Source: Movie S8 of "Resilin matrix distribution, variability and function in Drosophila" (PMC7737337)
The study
Resilin is an elastic protein matrix of insect cuticle, made of Pro-Resilin monomers that can be cross-linked through dityrosines. The authors map tagged Pro-Resilin in Drosophila melanogaster and use RNAi and Crispr/Cas9 to reduce or alter it, then examine the adult flies.

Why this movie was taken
It belongs to a set of three comparing wild-type flies with two pro-resilin mutants. The flies here are adults homozygous for pro-resilin CC-RR, a three-base deletion in the alternative exon 2 that changes one amino acid and removes the next in the chitin-binding (R&R) domain of the long isoform; the short isoform lacks this domain. Unrestrained flies are filmed in a lidded polystyrene multi-well plate, in ordinary light and colour, with no fluorescent marker. One well fills most of the view. According to the methods, a DNT DigiMicro 2.0 Scale digital microscope was used. The printed clock runs for about 24 s; there is no scale bar.

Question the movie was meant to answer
What are the wing posture and the movement of flies with this mutation when they are free in a well?

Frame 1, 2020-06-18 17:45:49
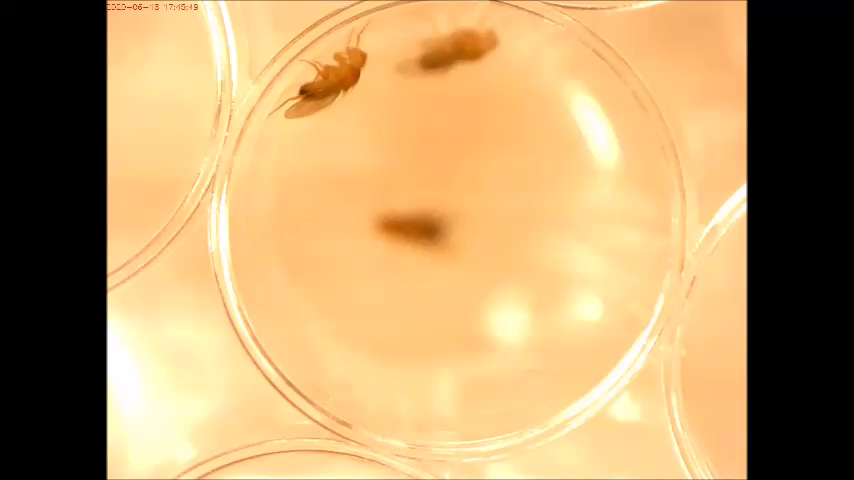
Adult flies homozygous for the CC-RR allele are loose in the well, and their wing hinges and legs are what this movie tests. At rest, a wild-type fly folds its wings back over the abdomen. Small steering muscles act on the hinge sclerites to set that posture, while large thoracic muscles drive flight indirectly by deforming the thorax. Resilin is a rubber-like cuticle matrix that stores and returns elastic energy, so flexible joints such as the hinge could depend on it. The R&R domain of the long isoform binds chitin, so this mutation probably weakens resilin's anchorage to the cuticle while leaving the short isoform's sequence intact. The test is whether these flies still hold their wings normally, walk, jump or fly.

Three flies are visible. The sharpest, near the wall, shows its legs and side, and its wing extends backward past the abdomen tip, beside and below the body axis rather than clearly flat over the back. That could be a lowered wing, but the oblique view could also produce it. A second fly nearby also has a wing trailing behind it. The third, in mid-well, is too defocused to judge, probably because it is at another depth. One frame cannot show who is moving.

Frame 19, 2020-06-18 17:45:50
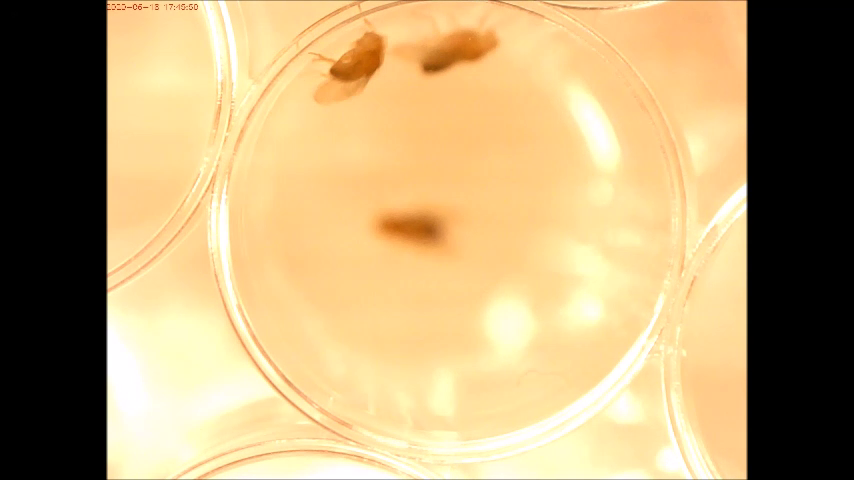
The fly by the wall moves on its legs, so leg muscles and joints can reposition the body despite the CC-RR mutation. It barely shifts at first, then swings its body in a fraction of a second with the hind legs spread, pauses, and turns partly back, ending farther along the wall and closer to its neighbour. The speed suggests active turning steps rather than a slide, though a brief loss of footing is possible. No flight is seen.

As it turns, its broad wing membrane comes into view and ends up angled off one side of the abdomen, leaving the abdomen tip uncovered. Persisting through several body orientations, this makes a displaced wing more likely than the first view did, though body roll still matters. The neighbour stays put, but its wing no longer overlaps its abdomen tip and now lies to one side: either the hinge moved or the body rolled. The mid-well fly does not visibly move.

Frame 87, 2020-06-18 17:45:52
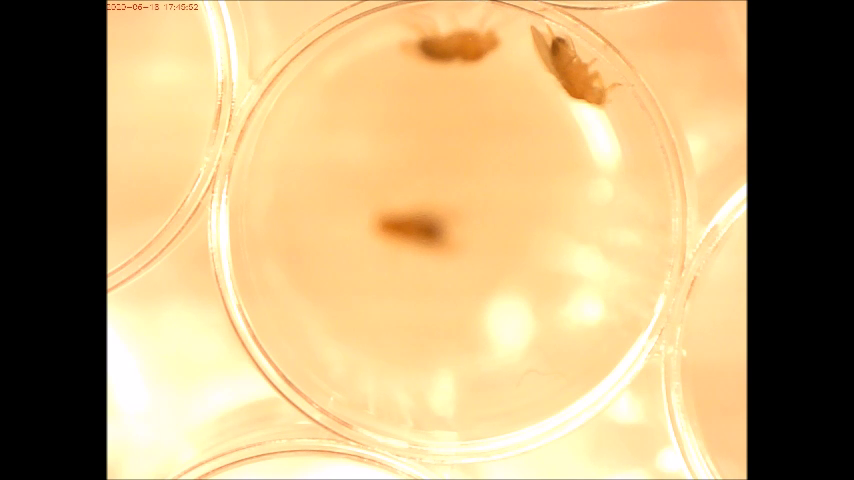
The CC-RR fly walks along the wall past its neighbour, so its legs can sustain coordinated travel as well as turning. It covers about three body lengths in under two seconds, steadily and head first, then heads along the curve on the far side. This favours stepping over the loss of footing considered earlier. Its wings do not open for flight and no jump is visible.

As it passes, its legs lie mostly toward the wall while a wing trails on the opposite side, finally with a gap between wing and abdomen. That supports abnormal folding but weakens the earlier lowered-wing reading, since a wing opposite the legs may be held out or up; the view still limits this.

The neighbour realigns with the wall as the walker approaches, and its wing becomes hard to see, so body rotation probably explains much of its apparent wing shift. It may have responded to the walker, but differing focus leaves contact uncertain. The mid-well fly stays still.

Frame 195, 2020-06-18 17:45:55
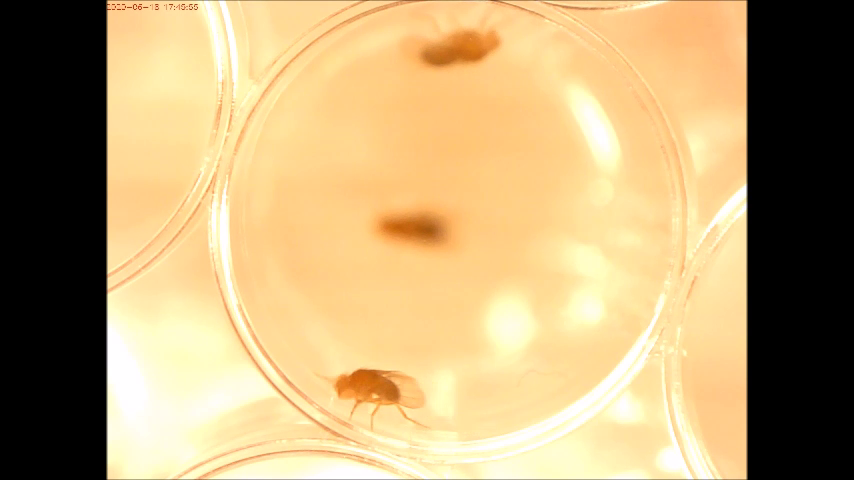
The CC-RR fly keeps walking head first around the wall to the far side of the well, so the mutation does not prevent a sustained, fast run. It covers about eight body lengths in three seconds, more than doubles its speed for roughly half a second near the end, then slows sharply. Assuming a body about 2.5 mm long, the burst is around 15 mm/s, well inside the 7–45 mm/s measured for wild-type flies walking on a flat surface (PMC3545443). Stepping is therefore enough to explain it, though a brief hop could be missed. The wings never spread for flight.

Now in side view, with its legs planted toward the wall, the fly shows a broad wing blade behind the abdomen. Blades folded flat over the back should look nearly edge-on from here, so this one is probably tilted, which fits a faulty hinge rest position and revives the lowered-wing reading. Body roll could still contribute.

The neighbour swings its abdomen away from the wall only after the walker has left, so this movement at least is probably spontaneous. The mid-well fly tilts its darker end briefly early in the interval but does not travel.

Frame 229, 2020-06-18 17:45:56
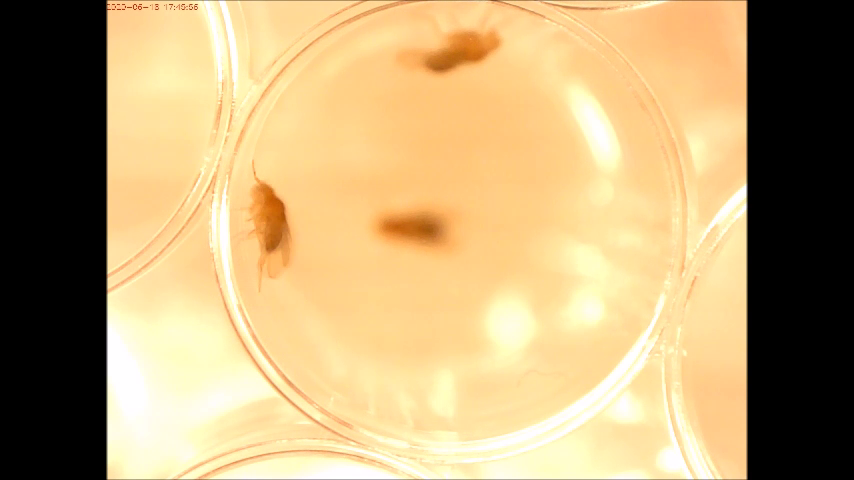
The CC-RR fly now shows both wings at once, and they are not stacked over its back. As it pauses to turn at the wall, one narrow blade lies along the dorsal side while the other hangs broadly past the abdomen on the leg side, with the abdomen between them. This could reconcile the earlier conflicting readings, which may have caught different wings. Body roll can tilt a folded pair but should not separate the blades this widely, so hinges that fail to hold the normal folded position are now the likelier cause, probably through weakly anchored resilin.

The legs still work well: the fly reaches forward toward the wall, steps in bursts with a slow turn between, then covers over a body length in about 0.2 s, plausibly a fast run. The wings do not open for flight.

The neighbour tilts its abdomen away from the wall, exposing a wing on its leg side, perhaps a second lowered wing. The mid-well fly stays still.

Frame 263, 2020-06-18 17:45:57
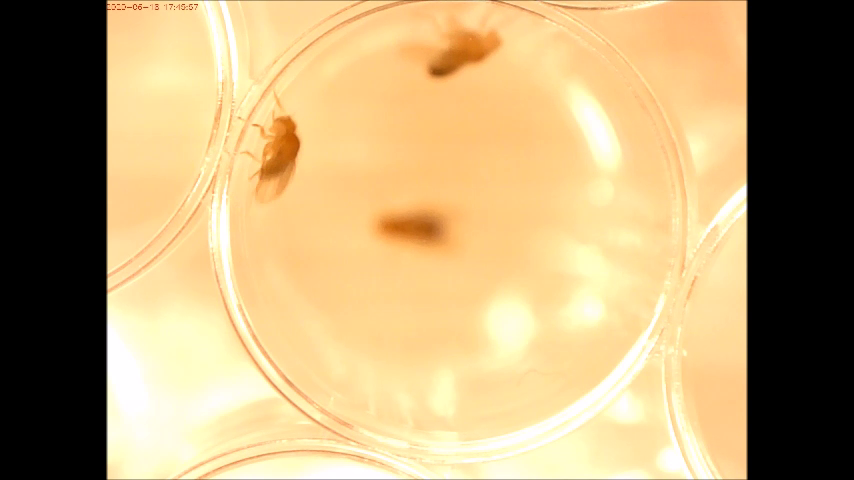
The CC-RR fly pivots out of its alignment with the wall and steps back into a walk, so its leg joints can stretch, flex and regain footing on a curved surface; whether sight or touch guides this cannot be told here. For the first part of the interval it makes almost no headway: its body briefly looks short, as if pitching toward or away from us, then lengthens again. The forelegs then reach to the wall and it advances about one body length, fastest at the end, which fits stepping rather than a jump.

The wing blade turns with the thorax through the pivot without opening or refolding, suggesting an abnormal rest position rather than flight activity. It often lies to one side with the abdomen tip bare, but here partly on the side away from the legs, so roll still limits the "lowered" reading.

The neighbour tilts its abdomen farther from the wall while a broad wing stays on the leg side. The wider gap comes largely from the abdomen's movement, so it is weak evidence for a lowered wing, although a wing folded on the back would be expected on the other side. The mid-well fly remains still.

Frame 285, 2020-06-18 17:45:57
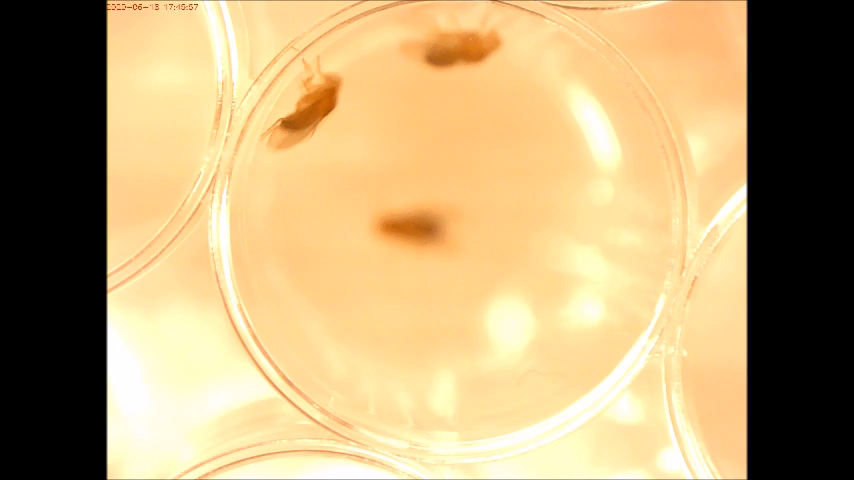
The CC-RR fly steers itself along the curved wall in short bursts, so its legs can reposition the body on demand. It steps forward less than one body length, turns partway, holds nearly still, then swings its head sharply away from the wall. The final swing is fast enough to blur the head, but the feet still reach toward the wall, which fits a pivot on planted legs better than a jump or flight.

Before the turn, a broad blade trails past the abdomen on the leg side and a narrow one runs down the back, with a gap between them. This second view of separated blades strengthens the case for hinges that fail to fold the wings. After the pivot, the broad blade lies away from the legs, so its apparent side still changes with body roll.

The neighbour swings its abdomen back toward the wall while its head and trailing wing barely shift, so its abdomen is moving on a nearly fixed thorax. The mid-well fly stays still.

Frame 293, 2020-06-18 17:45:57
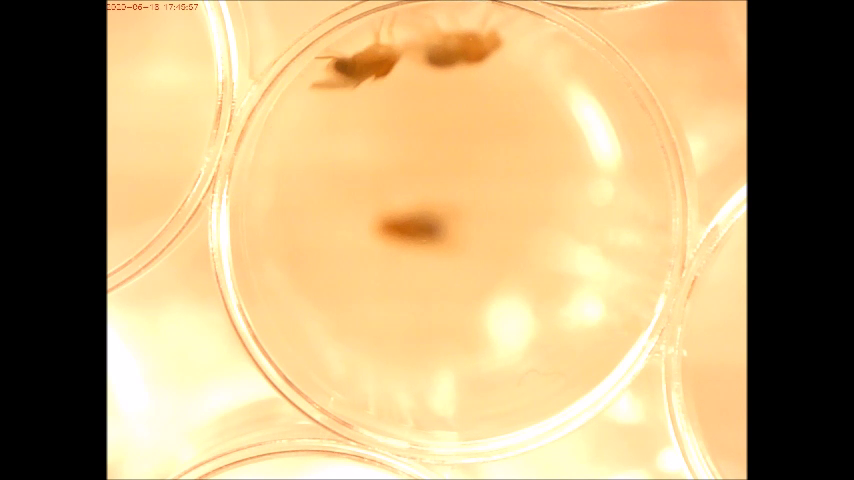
The CC-RR fly goes straight from its pivot into a walk along the wall, covering about one body length in a fraction of a second and speeding up slightly. Its heading turns with the curve, and the legs nearest the wall change from bent to reaching, which fits stepping guided by touch or sight. It ends just behind the neighbour, which does not react. Contact is uncertain.

The wings do not open for flight, but the blade on the side away from the wall changes from broad to narrow and ends well clear of the abdomen, with an open gap between them. The narrowing is probably body roll turning a tilted blade edge-on; the gap adds to the case for a hinge that does not hold the wing folded. The thin projection on the wall side could be a hind leg or the other wing.

The clearly reaching legs are all on the wall side. Small points on the opposite side of the thorax are too blurred to tell a far leg from a wing base or bristles. The mid-well fly stays still.

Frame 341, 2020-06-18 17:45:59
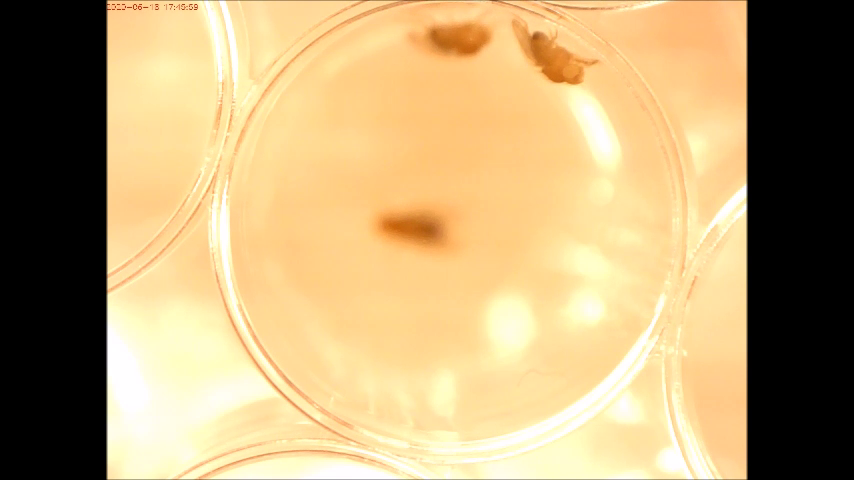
The CC-RR fly walks past, or over, its neighbour without taking flight, so its legs keep up forward travel even when another body is in the way. It covers nearly three body lengths in the first second, then stops with its head turned inward and legs still reaching for the wall. The bodies overlap midway, so contact is possible but unproven; the sharper fly emerging ahead is probably the same walker. The neighbour stays at its foothold but settles slightly toward the wall and looks shorter after the pass.

The walker's wing still projects as a broad blade past and beside the abdomen, on the side away from the reaching legs. A displaced posture that survives the run fits a faulty hinge rest position more than a passing adjustment.

The mid-well fly tilts slightly again. Two faint projections diverge beyond its darker end; if that end is the abdomen, as in the others, they may be splayed wings, but defocus leaves legs possible.

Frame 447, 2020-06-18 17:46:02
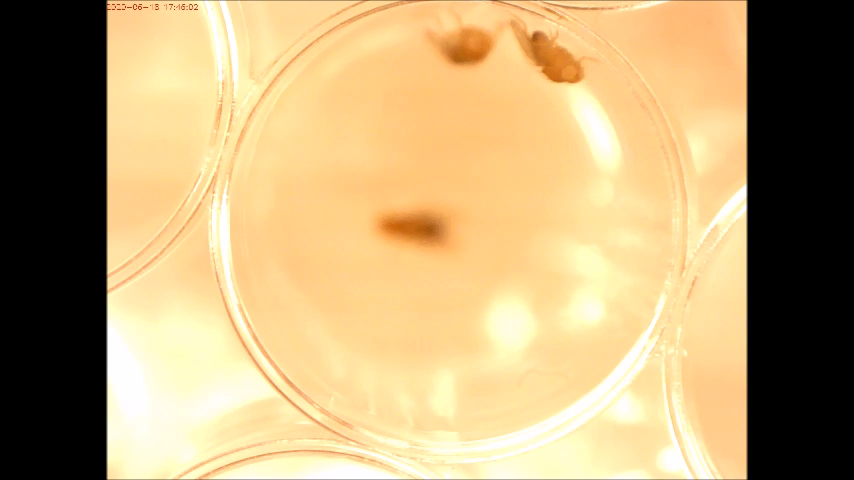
The CC-RR walker stops travelling and works its forelegs while its thorax stays almost in place. They reach toward the wall, draw in toward the head, extend again and end tucked close, so these joints flex and extend repeatedly. This may be probing for a foothold or grooming; the rhythm is not resolved. Its wing stays angled off the dark abdomen tip, with the gap open, for the full three seconds. Held through a standstill, this looks like a resting posture rather than a by-product of running or turning, which strengthens the hinge explanation.

The neighbour becomes active. Its body shortens as it pivots beside the wall, then a broad, pale wing shows well to the side of the abdomen in short pulses over roughly 0.7 seconds. Its head and thorax barely move during those pulses, so body roll is not enough: the wing itself moved, either driven at the hinge or pushed by a hind leg, as in grooming. Its legs keep reaching wallward, and it does not fly. The mid-well fly stays still, its possible splayed wings unresolved.

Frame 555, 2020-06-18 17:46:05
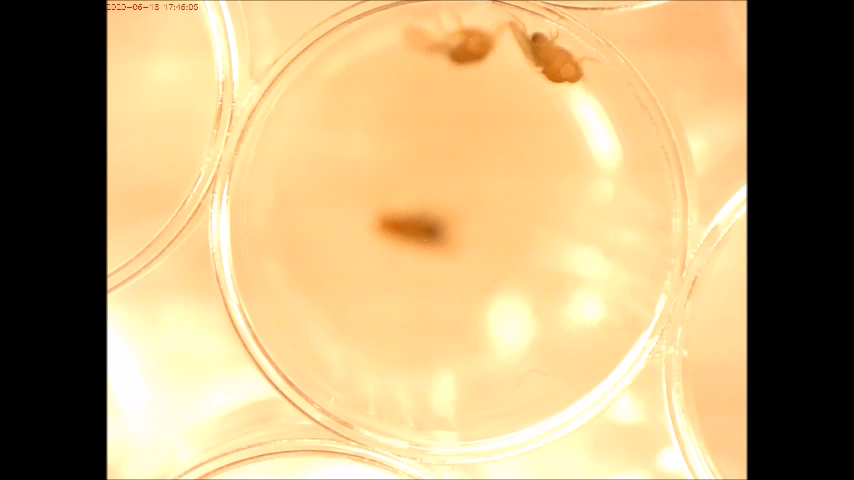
The CC-RR walker stays at its foothold and keeps working its forelegs, so leg muscles are moving individual limbs without carrying the body forward. The forelegs reach out beside the head, partly withdraw, reach again, then stay tucked close for the last second or so. Probing or grooming both remain possible, since no clear rubbing is resolved. Its wing stays angled away from the dark abdomen tip with the gap open, now for about six seconds of standing. This points to a stable hinge set-point rather than a passing steering-muscle adjustment.

The neighbour shifts on the spot: its abdomen tips away from the wall and returns several times, with a pale process wagging on the wall side at irregular short intervals, and at the very end a broad, pale wing reappears past the body. Its head and thorax stay almost fixed meanwhile, so the abdomen and appendages are moving on a still thorax. This would fit cleaning with the hind legs, whose bouts last about 0.15–2 s in other flies (PMC6594582), but no rubbing is resolved. No fly takes off. The mid-well fly tilts at most slightly, so its posture remains unresolved.

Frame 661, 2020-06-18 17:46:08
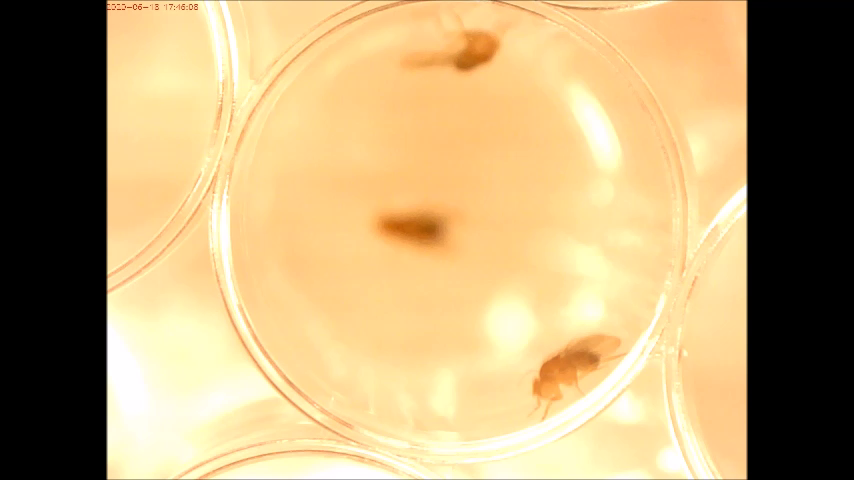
The CC-RR walker ends its long stand and runs about five body lengths along the wall in roughly three seconds. It shifts in place at first, turns its head along the curve, then walks with an uneven pace, about twice as fast in the last second as in the one before. That is still only around 8 mm/s if the body is 2.5 mm long, with brief peaks near 10 mm/s, an ordinary walking speed. Leg joints therefore resume travel after a long stop despite the mutation, and the wings never beat for flight.

During the run two pale blades diverge beside the abdomen, both on the side away from the wall. In the closing profile, with legs reaching wallward, a broad blade lies along the opposite side of the abdomen. This supports tilted, incompletely folded wings, but argues against my lowered-wing reading for this pose.

The neighbour keeps its foothold but repeatedly shows a wing, now broad, now long and narrow, in many pulses often only about 0.1 s long. Its thorax bobs by less than a tenth of a body length, too little for body rotation alone, so it is probably moving the wing, perhaps during grooming. The mid-well fly stays put.

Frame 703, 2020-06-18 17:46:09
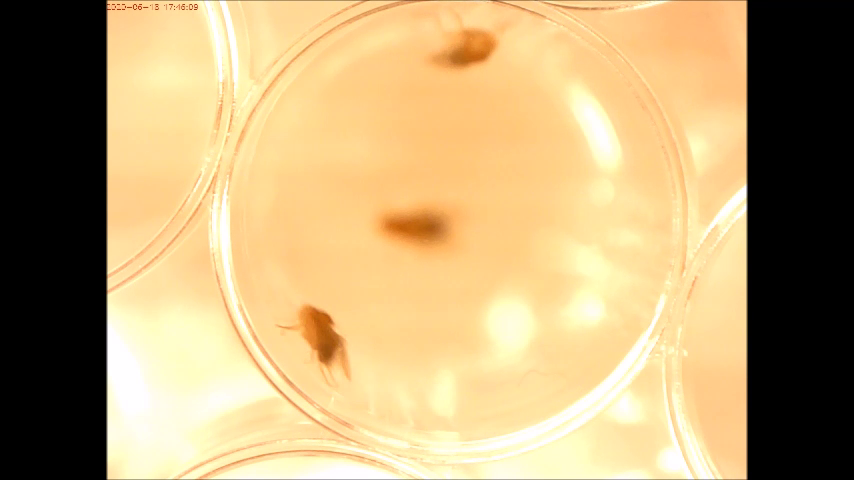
The CC-RR walker keeps running head first along the wall, so its legs sustain fast, coordinated stepping straight on from the previous run. It covers roughly three to four body lengths in little more than a second, slowing about midway and then accelerating. The fastest part is only around 11 mm/s for a 2.5 mm fly, so walking explains it. The legs alternate between reaching and bent poses as the heading follows the curve, and the wings neither spread nor beat.

In clear profile, a broad blade runs back along the side opposite the legs and past the abdomen tip. It stays close to the dorsal abdomen, so this pose does not support a drooping wing, and slight roll could make a nearly folded wing look broad. After the last turn, a narrower blade stands apart from the abdomen tip, so imperfect folding remains possible.

The neighbour's long wing vanishes within about 0.2 s while its thorax shifts only a few hundredths of a body length, which again suggests movement of the wing rather than rotation of the body. The mid-well fly stays put.

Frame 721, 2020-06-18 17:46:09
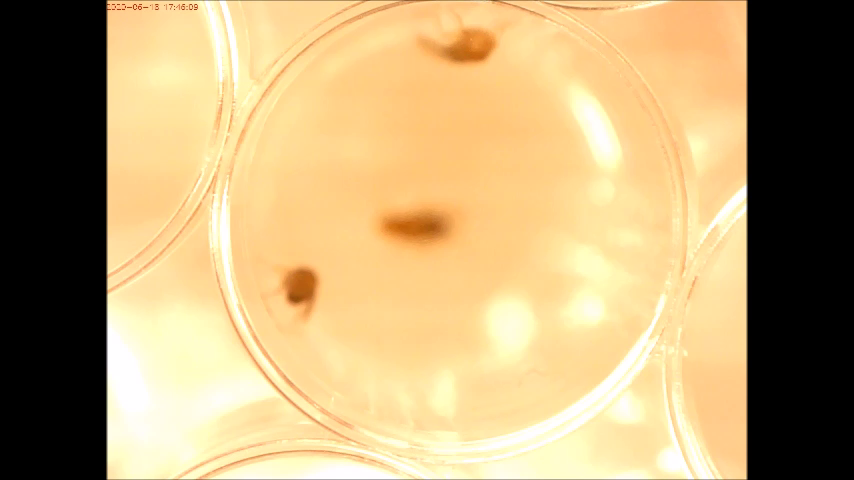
The CC-RR walker brakes from its run and pitches its body toward or away from us, so its legs can reorient it steeply and still hold on. It advances less than a body length, mostly at first, then nearly stops. Its outline shrinks from a long profile to a compact oval as several legs spread and bend toward the wall. This is probably a turn to climb up or down the wall; the dark end still in view suggests the abdomen is tilted toward us, but the direction is uncertain. No takeoff is seen.

The narrow blade beside the abdomen shortens with the body but still seems to project past it, on the side away from the wall. A wing lying along a strongly tilted body should shorten too, so this remnant hints at an angled wing, though a hind leg overlaps it.

The neighbour's wing-side process shows behind its abdomen, is withdrawn, then reappears longer on the wall side, while its head and thorax hold nearly still; this is again movement of the appendages rather than of the whole body. The mid-well fly stays put.

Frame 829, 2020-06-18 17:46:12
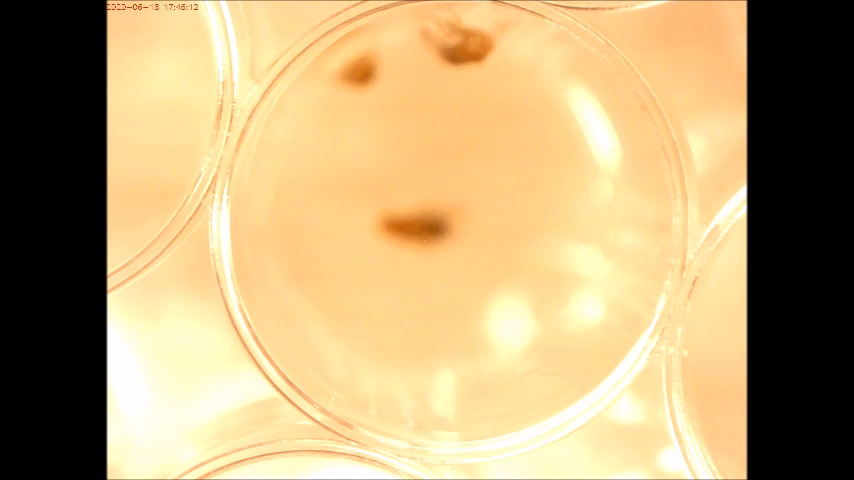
The CC-RR walker moves out of its former focal depth while travelling along the wall, so its legs can grip and carry it over a steep surface despite the altered resilin. It first stays foreshortened and quickly blurs as it leaves the plane where its legs were sharp. This supports my last note's idea that the pitch was a turn up or down the wall. Its dark rear end faces us as it goes, so it is probably walking head first away from the camera; whether that means up or down the well is not shown. Its body then lengthens and follows the curve, making about three and a half body lengths in the first 1.7 s. At around 5–6 mm/s for a 2.5 mm fly, this needs only walking, and no flight is evident. For the last second or so it almost stops, turns slightly and foreshortens again, probably reorienting on the wall.

Its wing outline is lost with the defocus, so this stretch says nothing about the hinges.

The neighbour shifts its abdomen and appendages on the spot, its pale processes now bunched on the wall side, with wing and legs hard to separate. The mid-well fly shows repeated small tilts but no lasting change.

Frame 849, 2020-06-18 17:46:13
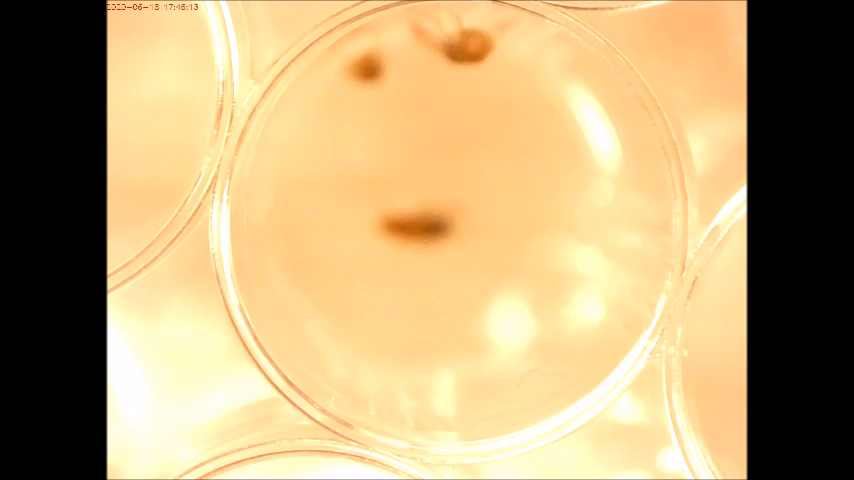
The CC-RR walker pauses on the steep wall and pivots almost on the spot, so its legs can still hold and turn the body there. It shifts only about a tenth of a body length toward its neighbour, while its outline shrinks from a slanted oval to a nearly round one and then slants slightly again. The body is now probably almost end-on to us, facing up or down the wall. Its wings remain too blurred to judge.

The neighbour keeps its head and thorax still on its foothold. The pale processes bunched on the wall side draw out late into longer, spread strands reaching away from the body toward the walker. They could be a wing or extending legs, so they add little to the case for a hinge defect.

The mid-well fly briefly widens and tilts at its darker end, then returns, perhaps a small postural shift. No flight is seen.

